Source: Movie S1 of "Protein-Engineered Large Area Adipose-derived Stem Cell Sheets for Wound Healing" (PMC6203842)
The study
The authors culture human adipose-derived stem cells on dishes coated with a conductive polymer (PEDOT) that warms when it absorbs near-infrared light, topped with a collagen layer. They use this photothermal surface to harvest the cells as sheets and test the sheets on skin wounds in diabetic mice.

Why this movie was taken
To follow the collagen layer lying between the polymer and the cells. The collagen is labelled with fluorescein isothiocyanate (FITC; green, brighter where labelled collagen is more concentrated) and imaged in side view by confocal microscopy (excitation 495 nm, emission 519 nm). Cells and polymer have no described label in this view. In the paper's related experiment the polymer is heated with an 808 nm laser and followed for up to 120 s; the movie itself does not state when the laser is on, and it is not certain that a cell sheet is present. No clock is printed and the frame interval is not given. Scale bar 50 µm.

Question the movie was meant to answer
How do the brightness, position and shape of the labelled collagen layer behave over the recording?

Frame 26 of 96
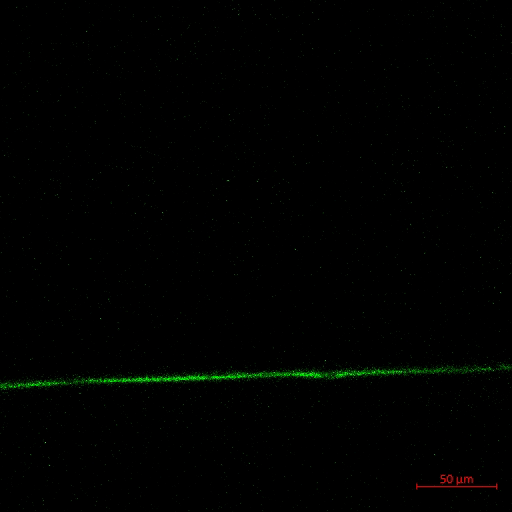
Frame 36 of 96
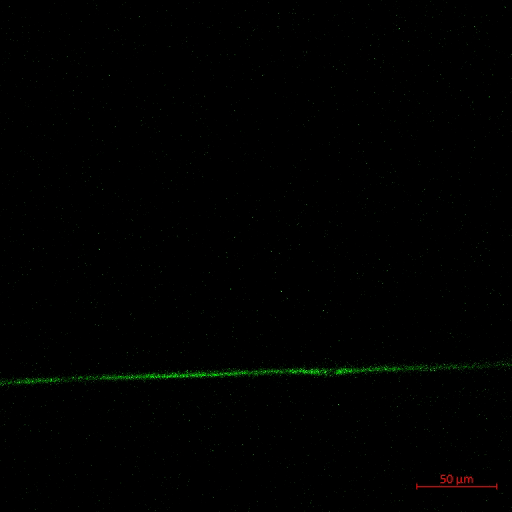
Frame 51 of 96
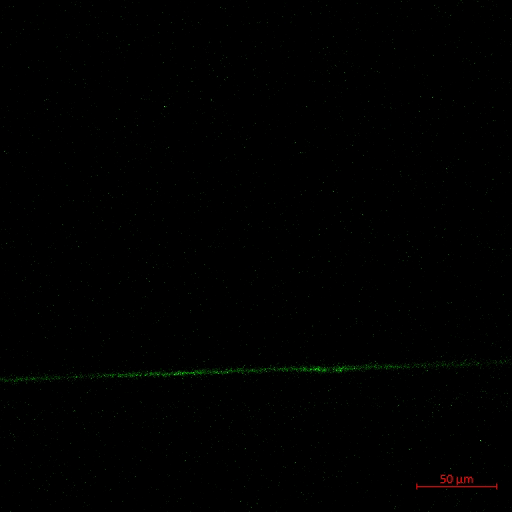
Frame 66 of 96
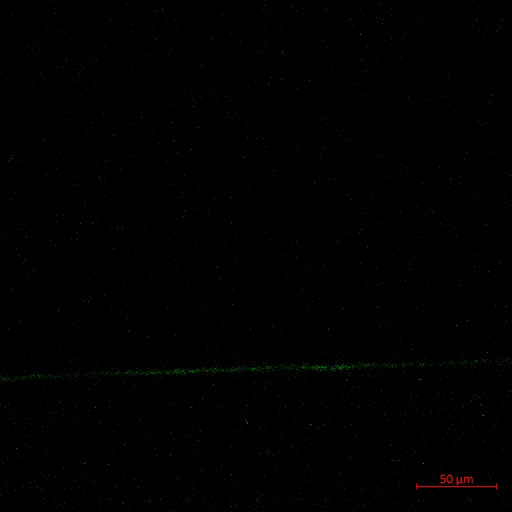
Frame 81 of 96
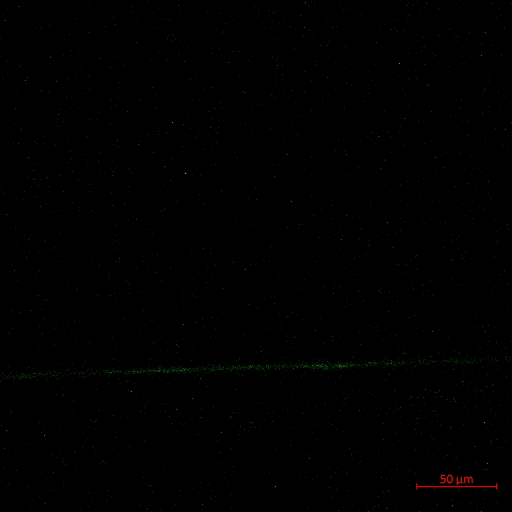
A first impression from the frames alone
Movement leads the main loss of label and continues after the loss has levelled off. Seen in frames and measured in the notes: movement is fastest through about frame 36 (about 4 µm), while much of the core signal is lost after that, with the steepest drop at frames 36 to 41. The coat still creeps from frame 81 to 96 when brightness is flat. Inference: displacement and signal loss do not follow one shared time course. A single focus-drift process would have to explain both dimming that lags movement and dimming that stops while movement continues. One reading is rapid thermal movement of the support followed by slower collagen loosening; another is ordinary drift plus unrelated fading.

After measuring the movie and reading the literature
Collagen layer moves first, fades later, keeps moving
In the one available side-view movie of a labelled collagen coat, the coat as a whole starts to shift about one recorded image before it loses most of its brightness, and it creeps on by about a micrometre and a half after the fading has stopped, so shift and fading do not follow the same clock; what causes each is untested.

The movie shows a thin line of FITC-collagen in side view. No cause can be tested with it: there is one field, no laser mark, clock, temperature, fixed bead, refocusing or unheated movie. It holds only 20 distinct images, each repeated about five times.

The observation stands for the coat as a whole. It rises 3.9 µm by frame 36 and 8.1 µm by frame 96. Its brightness is 96% at frame 21, 59% at 36, 39% at 41 and about 11% from frame 71. Loss follows movement by 5.5 to 6 frames, about one image, in all 20 leave-one-out fits up to frame 61. At the end the coat moves another 1.6 µm while brightness is flat; this creep appears in 8 of 8 column blocks. The early lead is less uniform: the fitted lag is positive in 8 of 8 blocks, but at the 10% level movement is first in 7 of 8, once by a hair, and the right edge is reversed. Against total movement, half-times nearly agree (35.9 and 37.1) and later loss finishes first. The steepest drop at 36 to 41 is not robust.

Are these one process? The lag alone cannot say, because brightness is nearly a single-valued function of displacement. The coat's tilt helps: at the same image height it can be at 100% or 7% of starting brightness, while all columns fade together. The line narrows instead of blurring and keeps its pattern. Simple axial defocus is a poor account of the fading; drift out of the plane is untested. Weak haze rises meanwhile, as released label would give. Constant bleaching would not wait three or four images.

What moves the coat is unsettled. A faint band some 17 µm below its start emerges as it fades and does not rise with it; planted bands were told apart. This speaks against a rigid shift of the support, but the band is unidentified, its strength fluctuates, and its height does not match polymer directly under the coat.

The paper reads the rise as sheet lifting, with 5.7, 9.8 and 14.7 µm at 60, 90 and 120 s, and Fig. 3l already shows a dim line still rising. The early lead and rate comparison are not there, nor in Fig. 1 or the supplement text. Photothermal collagen loss is known elsewhere (PMC7023522). What is left is modest: in this one movie, displacement is not a direct measure of collagen loss. Lifting, thermal deformation and optical shift remain open.

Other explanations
1) One axial focus drift causing both: about 15%. For: nearly single-valued brightness against displacement. Against: tenfold different brightness at the same height, narrowing, flat brightness over the last 1.6 µm. Out-of-plane drift untested.
2) Ordinary drift plus unrelated bleaching: about 15%. For: no laser mark; a small opposite drift before onset. Against: 3-4 flat images and then a sigmoidal fall, which constant-exposure bleaching would not give; both start within about one image.
3) Residual collagen lifted on a cell sheet (the paper's view): fits late rise of a dim line and the band that does not follow. Against: the band is already about 17 µm below the coat's start when first seen, so it is not simply the polymer under the coat; no cell sheet is visible.
4) Apparent or real shift from heating of medium, dish or objective: fits fast movement then creep. Against: should carry the lower band along if that band is a sample layer.
5) Thinning from below moving the centre: at most about 0.5 µm; the upper half-height edge itself rises 7.7 µm. Rejected.
6) Processing: repeats are regular and saturation negligible. Rejected for the main result; uneven real intervals between images are not excluded and could distort rates, though not the order of two curves taken from the same images.

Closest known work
Nearest: the source, PMC6203842 (opened): same fading and rise with three distances, and a dim line still rising; left as new are the lead of roughly one image, the flat-brightness creep measured, and the test by height. PMC7023522 (opened, passages): photothermal collagen gels whose fibres shrink or disappear on heating, with cell detachment; no coat position against label. PMC4536040 (opened, passages): apparent focal shift from refractive-index mismatch; the passages concern mismatch, not heating. PMC8605005 (thermal lensing in water) and PMC4568331 (light-induced sheet detachment), listed in checks, not opened. The group's earlier papers (refs 24-26) did not appear in the searches and were not read, so they could contain more.

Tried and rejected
First brightness window (fixed rows) clipped the rising coat and overstated loss; replaced by one following it. Movement leading everywhere and throughout: rejected; the right-edge block is reversed at onset, 2 of 8 blocks at half-time, all 8 at 75-90%. Steepest drop at 36-41: true for the whole coat, 5 of 8 blocks, and follows an unusually small step. Brightness set by height: rejected. Sideways drift: 0-2 px to frame 51; later 2-9 px rests on weak correlation. Mirror ghost as the lower band: unlikely, as it grows while the coat fades, but slope -1 is only 8 nominal log-likelihood units worse than -0.5. Band strength fluctuates (0.18 to 0.52 after frame 46). Part of one script failed and was rerun.

